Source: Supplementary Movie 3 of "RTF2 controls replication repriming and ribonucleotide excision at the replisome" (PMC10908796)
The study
The authors remove RTF2, a protein of the DNA replication machinery, from mouse cells and test what it does in cell growth, DNA replication and the response to replication stress. In cultured mouse embryonic fibroblasts carrying a conditional Rtf2 allele, the gene is deleted by infection with Cre recombinase.

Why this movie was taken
It is one of three live recordings made to follow nuclei and mitosis in these cultures. Cells express GFP-tagged histone H2B, which labels chromatin (shown in grey on black; brightness differs between cells with the amount of label). They were infected with Cre, seeded in glass-bottom dishes and imaged on a CellVoyager CV1000, one frame every 10 min according to the methods. Single panel, 46 frames; no clock or scale bar is seen in the first and last frames. The exact fibroblast line and the time after Cre are not stated for this movie; the cells are probably RTF2-deficient.

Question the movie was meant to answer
How do the labelled chromatin and nuclei behave over the recording, and if a cell enters mitosis, how does it proceed?

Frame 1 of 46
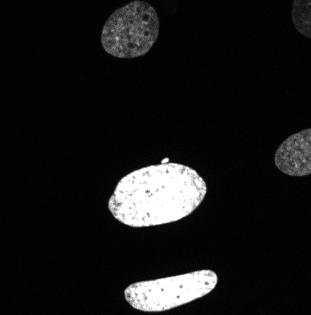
These mouse embryonic fibroblasts are all in interphase: H2B-GFP, built into nucleosomes throughout the genome, fills smooth-edged nuclei, and none shows condensed chromosomes. In the dim upper nucleus the chromatin is granular, with dark holes that are probably nucleoli and a few brighter spots that may be chromocentres, the clustered pericentromeric heterochromatin of mouse cells. The two brightest nuclei carry far more label and are saturated, so their chromatin texture, and any early condensation, would be hard to judge.

The largest nucleus has a small H2B-positive body at its edge. This is most likely a micronucleus, or a bleb still joined to the nucleus. Micronuclei usually form when a lagging chromosome or broken fragment is left out of the main nucleus at mitotic exit, so this cell may carry damage from an earlier division. The nucleus's size could reflect extra DNA or simply a flatter, well-spread cell; one frame cannot tell.

Normally, a fibroblast copies its DNA in S phase, condenses it, aligns the chromosomes and separates them into two equal sets. RTF2 acts at the replication machinery, so its loss could leave under-replicated or damaged DNA that blocks mitotic entry or disturbs segregation. The recording tests whether these nuclei stay in interphase or divide, and how faithfully.

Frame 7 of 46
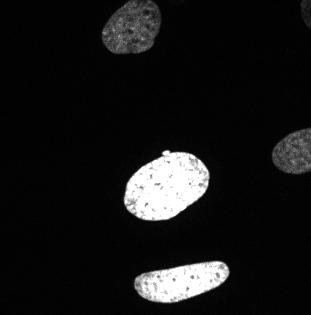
All the nuclei stay in interphase over this hour: H2B-labelled chromatin remains spread within smooth outlines, with no condensed chromosomes, although saturation could still hide early condensation in the two brightest.

The largest nucleus gradually becomes shorter and rounder, losing about a tenth of its projected area without widening, while its elongated neighbour keeps its shape. The cytoskeleton normally flattens and stretches a spread fibroblast's nucleus, so this cell is probably relaxing or redistributing that tension. Ordinary migration could do this, as could early cell rounding before mitosis; without visible condensation, the shape change alone does not show mitotic entry.

The small H2B-positive body stays beside the same stretch of nuclear edge as the nucleus turns slightly. A groove marks it off, but the labels meet throughout, so it is either a micronucleus pressed against the nucleus or a bleb still joined to it.

The nuclei shift in different directions, so the cells themselves are probably moving, and the upper dim nucleus gains a shallow dent, probably from local cytoskeletal pressure.

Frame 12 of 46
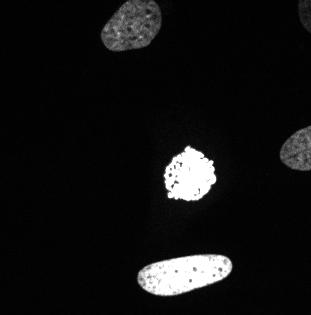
The largest cell has entered mitosis, so its earlier nuclear rounding was probably preparation for division. Over about half an hour, its chromatin breaks up into thick, bright clumps and strands separated by widening dark gaps, still within a smooth nuclear outline: this is prophase, when condensin compacts the replicated chromosomes. Then, within one 10-minute step, the outline collapses to a much smaller, knobbly mass with chromosome ends projecting from its edge, and a very faint H2B-GFP haze fills a broad area around it. This is probably unincorporated H2B escaping into the cytoplasm, so the nuclear envelope has almost certainly broken down; the cell body is still spread. Spindle microtubules are probably gathering the chromosomes in prometaphase. No metaphase plate is visible yet.

Entry shows that the G2 checkpoint did not hold this cell back, but not that its DNA is fully replicated or undamaged.

The small H2B-positive body rises from the nuclear edge during prophase but never clearly parts from it, so a micronucleus and a tethered bleb both remain possible. It is no longer distinguishable; its chromatin may have joined the mass, perhaps at the upper projection. The neighbouring nuclei remain in interphase.

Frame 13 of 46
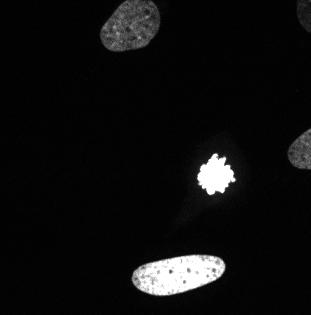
The dividing cell is pulling its chromosomes together in prometaphase. Within 10 minutes the condensed set shrinks to roughly half its projected area, the last internal gaps close, and blunt chromosome arms project all around its edge. Spindle microtubules are probably capturing kinetochores and drawing the chromosomes inward while condensin keeps shortening them. This rosette could be a metaphase plate seen from a pole, or chromosomes arranged around poles that have not separated; no edge-on bar is visible and saturation hides the interior.

The haze of free H2B-GFP outlines the cell changing shape: it draws in from a broad area to a compact body with one tapering extension toward the elongated neighbour. The cell is rounding up and leaving a retracting tail. The chromosomes have moved well away from that tail, so the cell body probably retracted as its adhesions loosened and cortical tension rose.

No chromosome or micronucleus is visible apart from the mass, though out-of-focus material could be missed. The neighbours remain in interphase.

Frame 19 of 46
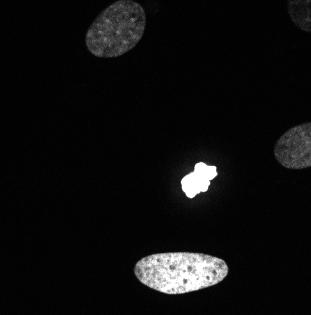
The dividing cell stays in mitosis without separating its chromosomes, 70–80 minutes after its nuclear envelope broke down. In this study's recording of a normal mitosis, at the same assumed frame rate, the two sets part within 20–30 minutes of breakdown, so this cell is clearly late. The spindle assembly checkpoint is probably holding it while kinetochores remain poorly attached. Its chromosomes never settle into a stable plate: the rosette becomes notched and lobed, then changes shape repeatedly, suggesting unbalanced or shifting spindle forces.

From the upper projection, a small H2B-positive piece stretches out, detaches and stays apart for at least 10 minutes. It could be a misaligned chromosome, a broken fragment or chromatin from the earlier micronucleus. It then disappears from view, either rejoining the mass or leaving focus.

In the last 20 minutes the mass first shrinks by about a sixth, then keeps its size while its projecting arms disappear and it becomes a smooth, two-lobed body. This could be tighter condensation, a tilted plate or early mitotic exit without segregation. The haze of free H2B had become a round disc, consistent with completed cell rounding, and is less distinct in the last step. The neighbours remain in interphase.

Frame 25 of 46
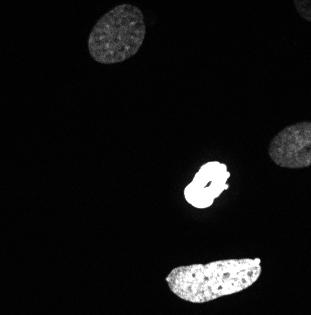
The dividing cell probably leaves mitosis without segregating its chromosomes, supporting the earlier possibility of mitotic slippage. Within 10 minutes, its compact H2B-labelled mass opens into a smooth ring with no projecting arms and about half again as much area, and no second chromosome set appears. The round haze of free H2B that had filled the cell is no longer distinct, as expected if H2B is being drawn back into a nucleus, although glow from the ring obscures it. The envelope is probably re-forming around the undivided chromosomes as cyclin B is lost. A late-mitotic ring viewed along the spindle, with its sister set out of focus, remains possible.

Two round chromatin bodies sit beside the ring, separate slightly, then return to its edge. These are probably micronuclei built on stray chromosomes or fragments. For about 30 minutes the ring is nearly stable; it then elongates, its hole narrows to a slit and a waist forms, probably as the cell respreads and the new nucleus is stretched.

The elongated neighbour stays in interphase but moves, develops a pointed end and, in the last 20–30 minutes, a bud at the other. Cytoskeletal force may be pushing chromatin out at weak spots in its lamina.

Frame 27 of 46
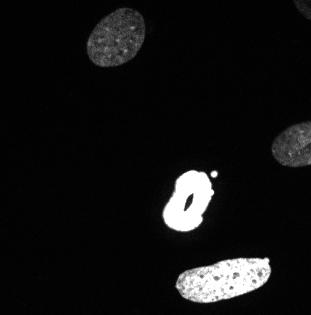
The undivided cell appears to be rebuilding an interphase nucleus. Over 20 minutes its H2B-labelled ring grows by nearly half in projected area while keeping a smooth outline. Chromatin decondensation and protein import through new nuclear pores probably swell it, and respreading of the cell probably flattens it. No sister nucleus has come into view, which strengthens the case for slippage, though an out-of-focus sister is still possible.

The hole, almost closed to a slit, opens again, so the ring topology survives the stretching. In other fibroblasts, doughnut-shaped nuclei have been traced to centrosomes that fail to separate in mitosis [PMC8307450]; chromosomes arranged around a single spindle pole could likewise have been enclosed as a ring here.

One of the two small chromatin bodies separates cleanly in the last 10 minutes as the main nucleus moves away, supporting its identity as a micronucleus. The other stays against the edge.

The elongated neighbour's pointed end becomes blunter while its opposite bud remains, so the point was probably a reversible, force-driven deformation.

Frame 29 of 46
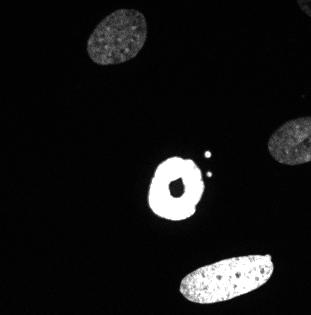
The new nucleus keeps swelling and spreading as the cell returns to interphase. Its H2B-labelled chromatin covers roughly a fifth more area after 20 minutes, still inside a smooth outline with no condensed arms, which fits continued decondensation, nuclear import and flattening. This is about half the relative growth of the previous 20 minutes. The waist disappears and the slit opens into a broad, rounded hole about three times larger, so the earlier pinching was a reversible deformation, not the start of a split. The ring itself persists; the hole is probably a channel of cytoplasm, as other toroidal nuclei surround cytosolic material [PMC10822581].

The second small chromatin body first sits at the nuclear edge, then comes clear, so this cell now has two probable micronuclei. They shift together, keeping their spacing, probably carried in the same moving cytoplasm, and neither visibly swells with the main nucleus. Still no sister nucleus appears, further favouring slippage.

The elongated neighbour remains in interphase with its bud, while its opposite end rounds further.

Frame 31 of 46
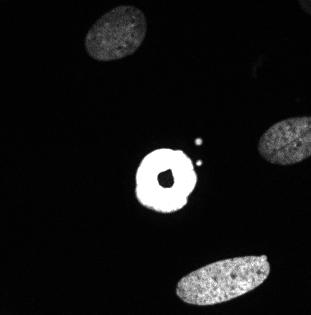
The re-forming nucleus is still expanding, but more slowly: its projected area grows by only about a tenth in 20 minutes, mostly by widening. The fastest phase of decondensation, import-driven swelling and flattening is probably over. The ring is now nearly circular, and its hole persists at about the same size, so the envelope seems to have settled around this channel. Shallow notches in the outline also persist, perhaps marking where neighbouring chromosome groups were enclosed unevenly.

The nucleus and both probable micronuclei travel in nearly the same direction and stay close together, which fits one migrating cell carrying all three. The micronuclei neither rejoin the nucleus nor clearly enlarge. They and the elongated neighbour look dimmer at the end, but chromatin texture changes in several nuclei at once, so a focus shift is likelier than H2B loss.

The neighbours remain in interphase, and the elongated one keeps its bud. No sister nucleus appears, so slippage remains the best reading.

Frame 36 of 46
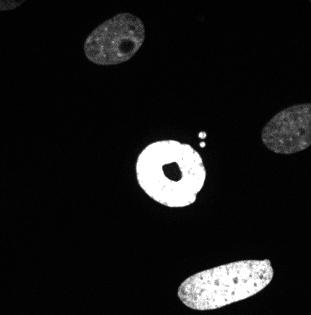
The undivided nucleus is still settling into interphase. Over 50 minutes its H2B-labelled area grows by about a sixth, slower than just after mitotic exit. Growth almost pauses for the first 20 minutes and then resumes, so swelling or spreading is uneven. Most of its edge smooths while one notch persists. The hole stays open and widens slightly, so this ring is a stable nuclear shape. Small dark spots now show within the saturated chromatin. They are probably chromatin-poor spaces opening as it decondenses and the nucleus thins, perhaps including re-forming nucleoli.

The two probable micronuclei draw to less than half their former spacing, mostly in the last 20 minutes, without fusing. They can therefore move separately, probably pushed by cytoplasmic flow or microtubule transport, and neither rejoins the nucleus.

The micronuclei and elongated neighbour brighten again, supporting a focus change as the cause of their dimming. The large round void appearing within 10 minutes in the upper nucleus, bordered by bright spots, is probably a nucleolus with chromocentres entering focus, although nucleolar fusion is possible. The neighbours stay in interphase, and no sister nucleus appears.

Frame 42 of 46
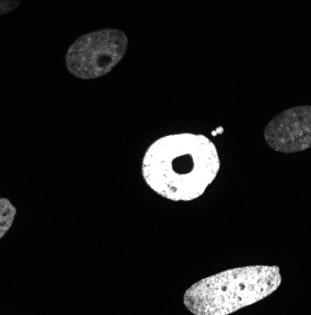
The undivided nucleus may be nearing a stable interphase size. Its H2B-labelled area grows by roughly a tenth over the hour, nearly all in the first 20 minutes, so swelling and flattening have almost stalled. An earlier pause was followed by more growth, so this plateau may not be final. The central hole persists and widens slightly. A low-H2B patch emerges in one part of the ring, first as small gaps, and becomes larger and clearer by the end. It could be a nucleolus re-forming as rRNA transcription resumes, or simply a chromatin-poor region; saturation may have hidden it earlier.

The two probable micronuclei move closer until they touch, and the pair swings around in the last 20 minutes, yet two separate lobes remain. Their envelopes have probably not fused, and neither rejoins the nucleus.

A nucleus migrates in from outside the field; its much weaker H2B label makes it an unlikely sister, so slippage still fits best. In the upper nucleus, the large void persists as the nucleus moves, supporting a nucleolus. The neighbours remain in interphase, and the elongated one keeps its bud.

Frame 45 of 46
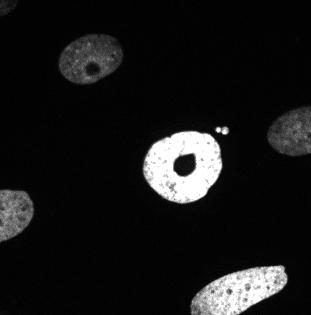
The undivided nucleus is still expanding slowly: its H2B-labelled area grows by about 6% in 30 minutes. More small dark spots open throughout the ring, fitting continued decondensation and flattening as the cell spreads, though saturation masks the finer texture. The central hole also widens slightly, and no second chromatin mass appears.

The low-H2B patch changes from a compact spot into an irregular cluster of small gaps. This weakens the case for a single re-forming nucleolus; several small nucleoli, or simply chromatin-poor spaces, would fit as well.

The two probable micronuclei rotate further as a touching pair, keep their unequal sizes and remain unfused beside the nucleus, so the cell has not reincorporated this chromatin.

The neighbours stay in interphase. One nucleus migrates farther in from outside the field, the elongated one keeps its bud, and the upper one keeps its probable nucleolus as it moves.

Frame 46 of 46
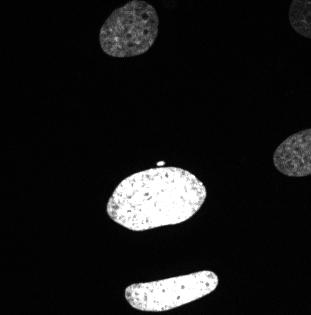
The cells almost certainly did not make this change: the last frame shows the opening scene of the recording again. No fibroblast would be expected to close a stable ring nucleus, lose its neighbour's bud and replace two micronuclei with one body within 10 minutes. Every nucleus also changes place and texture together, and the one that migrated in is gone. The scene closely matches the first frame without copying it and continues its trends backward: the largest nucleus is slightly longer and its elongated neighbour slightly smaller. It is therefore probably a time point just before the first frame, placed at the end; the ring did not heal and the micronuclei did not fuse. Here the small H2B-positive body stands clear of the pre-mitotic nucleus, favouring a micronucleus over a bleb, though a fine tether could be missed.

The previous frame is therefore the biological endpoint: one undivided, ring-shaped interphase nucleus with two probable micronuclei. That nucleus had regained about 85% of its pre-mitotic area. This fits retention of the whole replicated genome after slippage, though flattening also affects area and an unseen sister cannot be fully excluded. Such a cell would have roughly twice its former chromosome number, making it tetraploid if it began diploid. This single cell cannot show that RTF2 loss caused the failure.

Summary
A fibroblast normally condenses its replicated chromosomes, attaches them to a spindle and separates them once the spindle checkpoint is satisfied. Here one H2B-GFP-labelled cell entered mitosis but showed no visible segregation (times assume 10 min per frame). It began in interphase with a small chromatin body beside its nucleus. Prophase condensation started at about 70–80 min, and the envelope probably broke down at 100–110 min, when free H2B-GFP spread through the cell. The chromosomes gathered into a rosette by 120 min as the cell rounded up, then changed shape without forming a recognisable stable plate, and one piece briefly detached. Between 180 and 190 min, the compact mass opened into a smooth ring, probably as an envelope re-formed around the undivided set. From about 240 to 440 min, this nucleus swelled almost threefold in area, with pauses, decondensed, kept its hole, and was accompanied by two probable micronuclei. The neighbours stayed in interphase. The last frame is probably a time point from just before the first, so frame 45 is the biological endpoint.

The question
The movie answers partly. One cell enters mitosis (frames 7–12), gathers its chromosomes (frame 13), remains condensed for roughly 70–90 min (to frame 19), then returns to interphase as one ring-shaped nucleus with two probable micronuclei (frames 25–45). In the companion recording of a normal mitosis, segregation follows envelope breakdown within 20–30 min, and two cells in the other failed-mitosis recording reach a bridged anaphase in 40–50 min. This cell therefore stays condensed longer than all three without a visible anaphase, so mitotic slippage fits best. A sister set lost out of focus is not fully excluded, because the 10-min interval could miss a brief separation and saturation hides chromosome detail. The other nuclei move and deform but stay in interphase. Later work found that RTF2-deficient fibroblasts bypass the S–G2 checkpoint and activate the mitotic programme while still replicating [PMC13440383]; that could explain a failed mitosis, but replication is not reported here. With one dividing cell and no confirmed genotype for any of the three recordings, the movie cannot attribute the failure to RTF2 loss.

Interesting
1. The re-formed nucleus keeps an open hole for about four hours. In other fibroblasts, failed centrosome separation gives doughnut-shaped nuclei [PMC8307450], so the envelope may have closed around chromosomes arranged about one pole. The ring is clear; its origin is a guess. In the companion failed-mitosis recording, another ring nucleus with small bodies beside it lasts for hours and then condenses its chromosomes again, so the shape need not stop the cycle. Lamin, centrosome and microtubule labels in 3D would test the origin.

2. The cell has one probable micronucleus before mitosis and two afterwards. Chromatin excluded earlier may have failed to reintegrate, or new chromosomes may have been left out. I am fairly sure of the bodies, but not their lineage. Photoconverting H2B in the first micronucleus would trace it; centromere and γH2AX staining would separate whole chromosomes from damaged fragments.

3. The elongated neighbour gains a lasting bud at one nuclear end, while a point at the other recedes. A weak lamina may be yielding to cytoskeletal force. The bud appears at about 220 min (frame 23) and lasts to frame 45; its cause is uncertain. Lamin and cGAS reporters, with actomyosin inhibition and Cre controls, would test this.

